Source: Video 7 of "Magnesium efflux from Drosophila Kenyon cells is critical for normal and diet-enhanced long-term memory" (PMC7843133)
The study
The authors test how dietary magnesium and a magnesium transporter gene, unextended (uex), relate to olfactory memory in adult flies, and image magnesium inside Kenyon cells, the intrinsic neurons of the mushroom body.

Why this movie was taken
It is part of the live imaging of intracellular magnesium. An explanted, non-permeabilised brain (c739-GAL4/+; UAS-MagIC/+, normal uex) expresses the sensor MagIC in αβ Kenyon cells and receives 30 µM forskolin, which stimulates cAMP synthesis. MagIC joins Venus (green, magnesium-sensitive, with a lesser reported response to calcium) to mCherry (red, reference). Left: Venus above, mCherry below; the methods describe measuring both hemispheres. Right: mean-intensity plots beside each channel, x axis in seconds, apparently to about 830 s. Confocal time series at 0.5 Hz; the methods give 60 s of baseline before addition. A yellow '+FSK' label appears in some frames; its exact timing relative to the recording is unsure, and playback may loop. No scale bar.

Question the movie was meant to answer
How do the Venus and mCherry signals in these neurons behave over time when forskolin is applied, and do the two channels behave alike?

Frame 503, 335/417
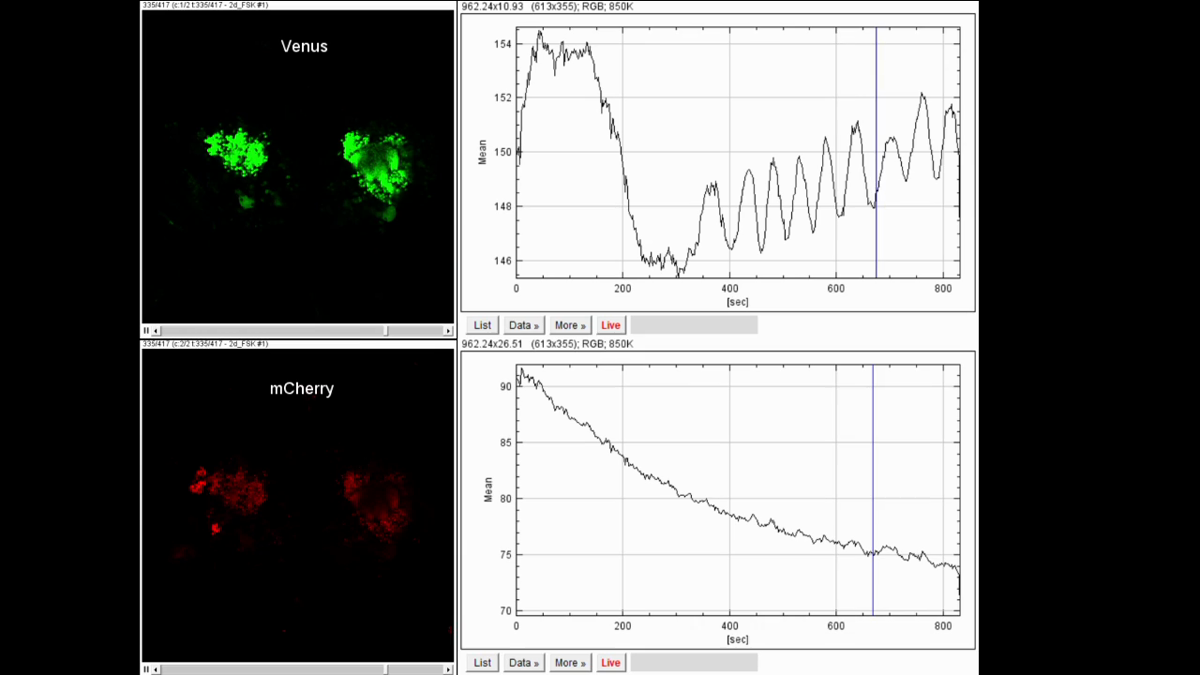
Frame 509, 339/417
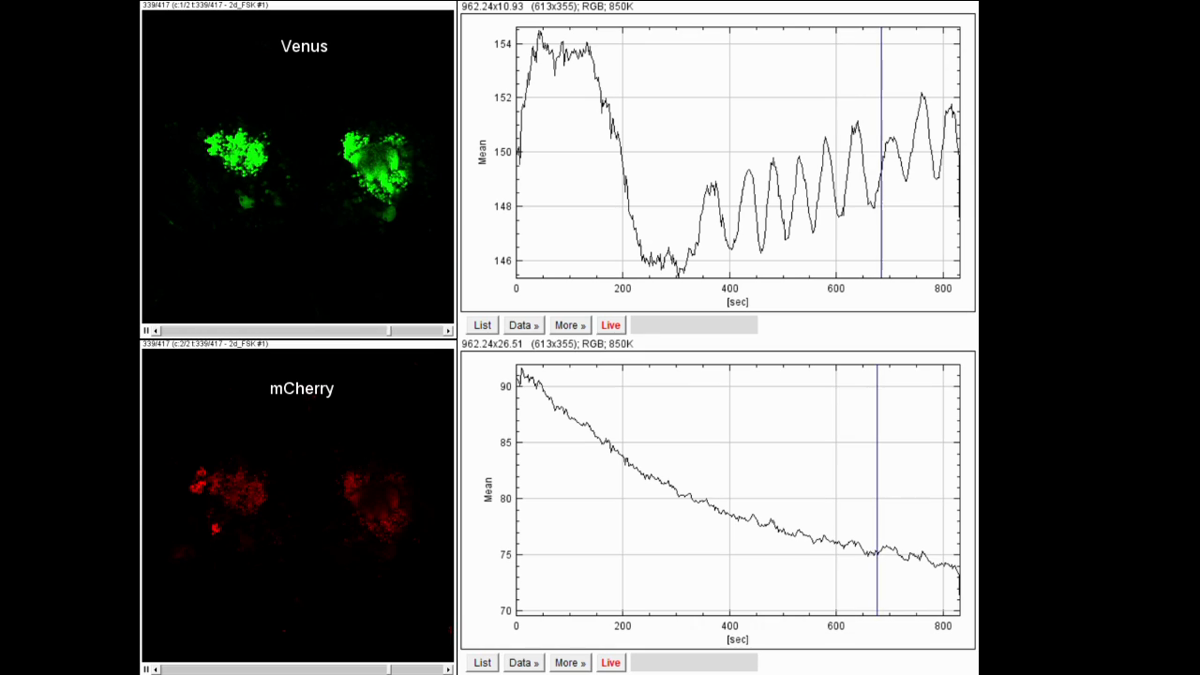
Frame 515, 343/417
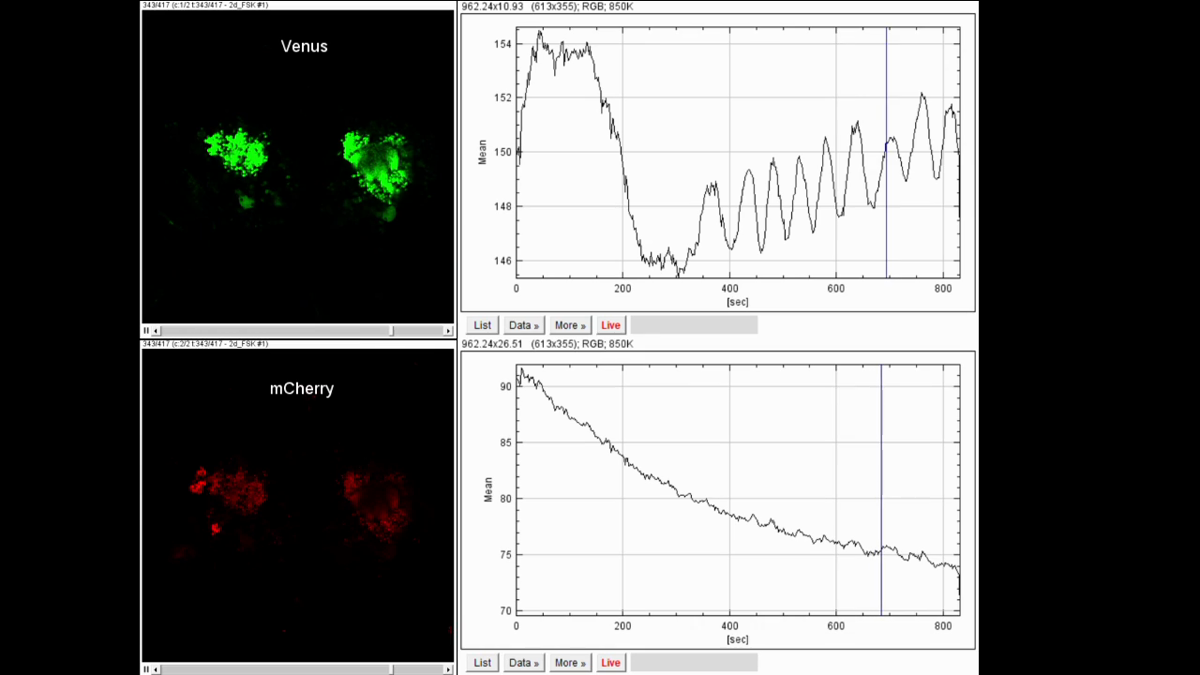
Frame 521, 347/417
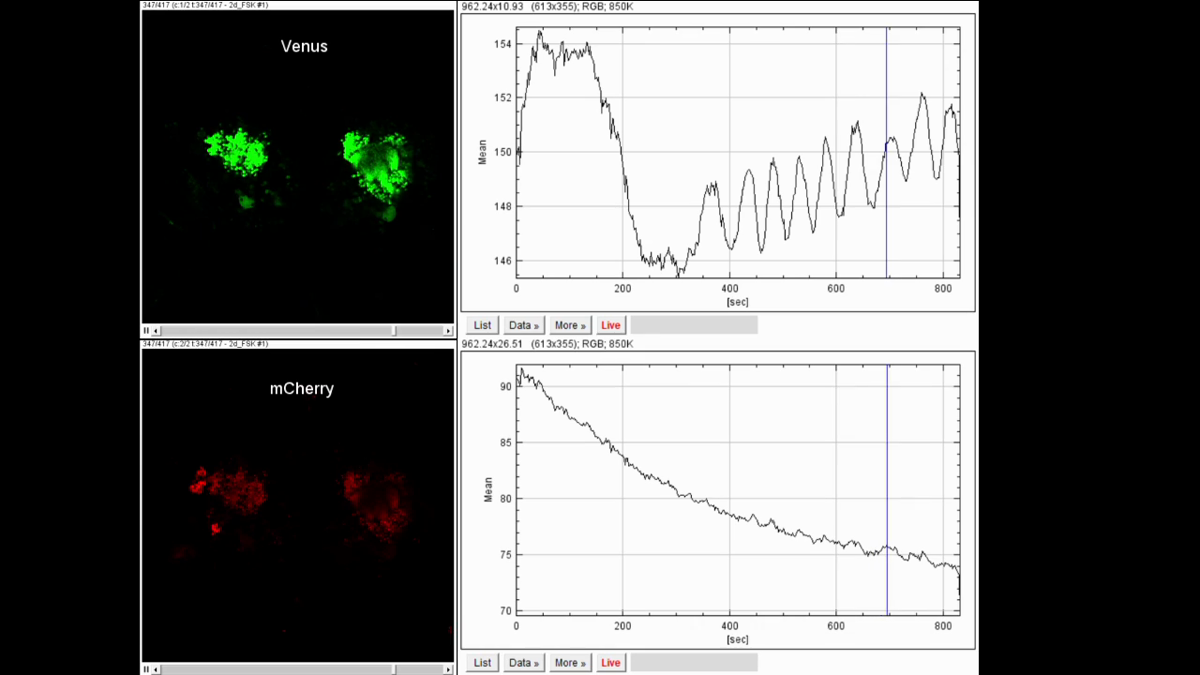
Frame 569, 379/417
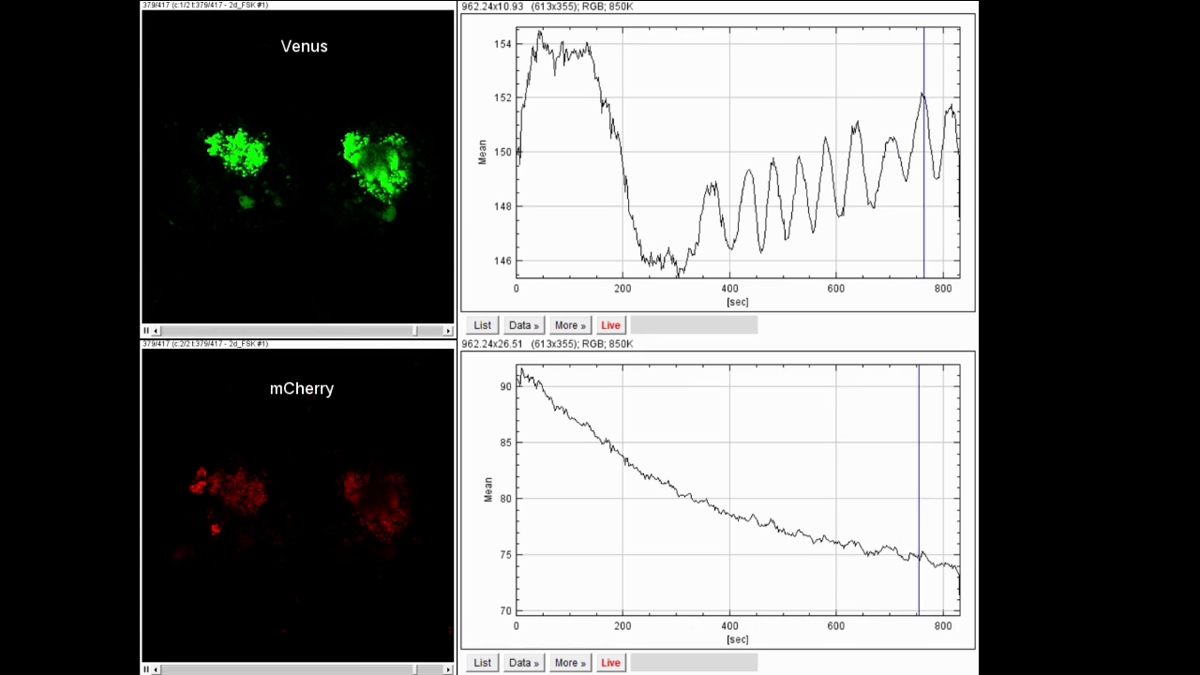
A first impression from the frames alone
One hemisphere nearly skips a wave, then rejoins the rhythm. Seen in earlier regional measurements: during the broad crest near 705 s, calyx-side cells gained Venus while the opposite cluster stayed almost level; both rose again in the wave cresting near 760 s. This argues against uniform laser or detector flicker. Inference: two oscillating populations could be coupled through commissural or modulatory input and briefly drop out of step. The same wave has the most mCherry involvement on the calyx side, so local axial movement is a strong rival.

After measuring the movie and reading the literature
A weak slow wave, weaker on one side
In one explanted fly brain, slow waves of a magnesium-sensor signal run almost together in the left and right memory centres; one of eight waves is weaker on both sides, and proportionally more so on the left, without either side losing time.

The claim that one hemisphere skips a wave does not hold as written. A closing test found that the 705 s wave is smaller on both sides: below the mean of the waves before and after in 15 of 18 left and 27 of 31 right tiles, with no difference in absolute fall (p=0.93). Nor is the left wave an outlier among its eight (Grubbs 1.79, critical 2.03). It cannot be tested in other brains here: Videos 5 and 6 are other treatments without a comparable oscillation.

What remains is modest. After forskolin, both clusters of mushroom-body neurons swing in Venus brightness about once a minute. In unsaturated pixels the left cluster rises 0.88 % at this wave, against 1.80 and 1.63 % around it; the right rises 2.34 %, against 3.06 and 3.23 %. Because left waves are smaller, a similar loss takes about half of the left wave and about a quarter of the right. Ten of 18 left but 2 of 31 right tiles fall below half. The left wave is reduced, not absent.

The dip is probably not a file artefact. A compression keyframe falls in the preceding trough, but removing its step leaves 0.84 %. The authors' plotted curve, fitted by both clusters with a 5 s lag, has a crest of 1.66 grey levels; the measured left wave predicts 1.66, a normal one 2.04 and a flat one 1.30, with typical error 0.14. Without that lag the fit was poorer and could not tell. The ratio shows the dip too, but is just as lopsided at 760 s, the supposed rejoining. On the right, mCherry swings most at 640 and 705 s, so movement or bleed-through may inflate that side.

No side falls out of step: the phase difference stays within about 40 degrees, though it is largest here. Lower coherence among left tiles is what a weak common wave in noise would give. The simplest reading, an inference, is ordinary variation in wave size, mostly shared, with some side-specific part: at 532 s the right is lowest while the left is high. Coupling, its route and the ion responsible are untested.

The paper averages the hemispheres; its Fig. 8D, a different record, already shows both calyces waving together with waves of varying size. Larval work found Kenyon cells of the two sides nearly independent for odours but modulatory neurons bilateral, which is context only. New here is only the side-by-side measurement of one brain. The authors' Dryad recordings could show whether wave sizes vary independently on the two sides.

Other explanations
1) Left drops out of step: contradicted in this brain as far as phase shows, 0 of 8 waves lost and difference within about 40 degrees. The lag is largest at this wave, so weak loosening is not excluded. About 8 %. 
2) Desynchronisation among left cells: tile coherence 0.34 at 680 s, but a low-amplitude common wave in noise gives 0.20-0.63. Not shown; about 7 %. 
3) Local axial movement or bleed-through: right mCherry swings most at 640 and 705 s (1.16, 1.15 %), r=0.68 with Venus, so the right wave may be inflated there and the asymmetry overstated. Left mCherry is unremarkable (0.46 %). A single plane cannot exclude it; about 15 %. 
4) Compression keyframe: real step, dip survives removal and the lagged plot fit favours it. About 4 %. 
5) Laser or detector flicker alone: would not give side-specific amplitudes across the waves. About 1 %.

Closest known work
PMC7843133 (source, opened in passages): same sensor, cells and rhythm; Fig. 8D already shows both calyces waving together with waves of varying size. Left as new: only the quantified left-right amplitudes and phase in the Video 7 brain, and one wave proportionally weaker on the left. 
PMC12889419 (passages opened): larval Kenyon cells of the two sides are functionally nearly independent for odours, while modulatory inputs respond bilaterally. Same coupling question; differs in stage, calcium and odour stimulation. 
PMC3779816 (searched within): nothing on slow oscillation. 
Rosay et al. 2001 (0.004 Hz calcium oscillation): only as cited by the source; not found or opened. 
Other searches: checks.

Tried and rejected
Phase slip: not found. Left-tile incoherence: within surrogate range. Left dip as outlier: rejected by Grubbs; my earlier 2.75 SD left the dip out of its own reference and overstated it. Left-only fall: rejected, right tiles fall by as much. Keyframe as cause: step removed, dip stays. Lateral movement: smooth drift. Plot fit without lag: poorer and not discriminating. Background: black, no contribution. First trace script ran out of memory and was rerun. Per-cell segmentation not attempted because of saturation and compression; 12-pixel tiles used.

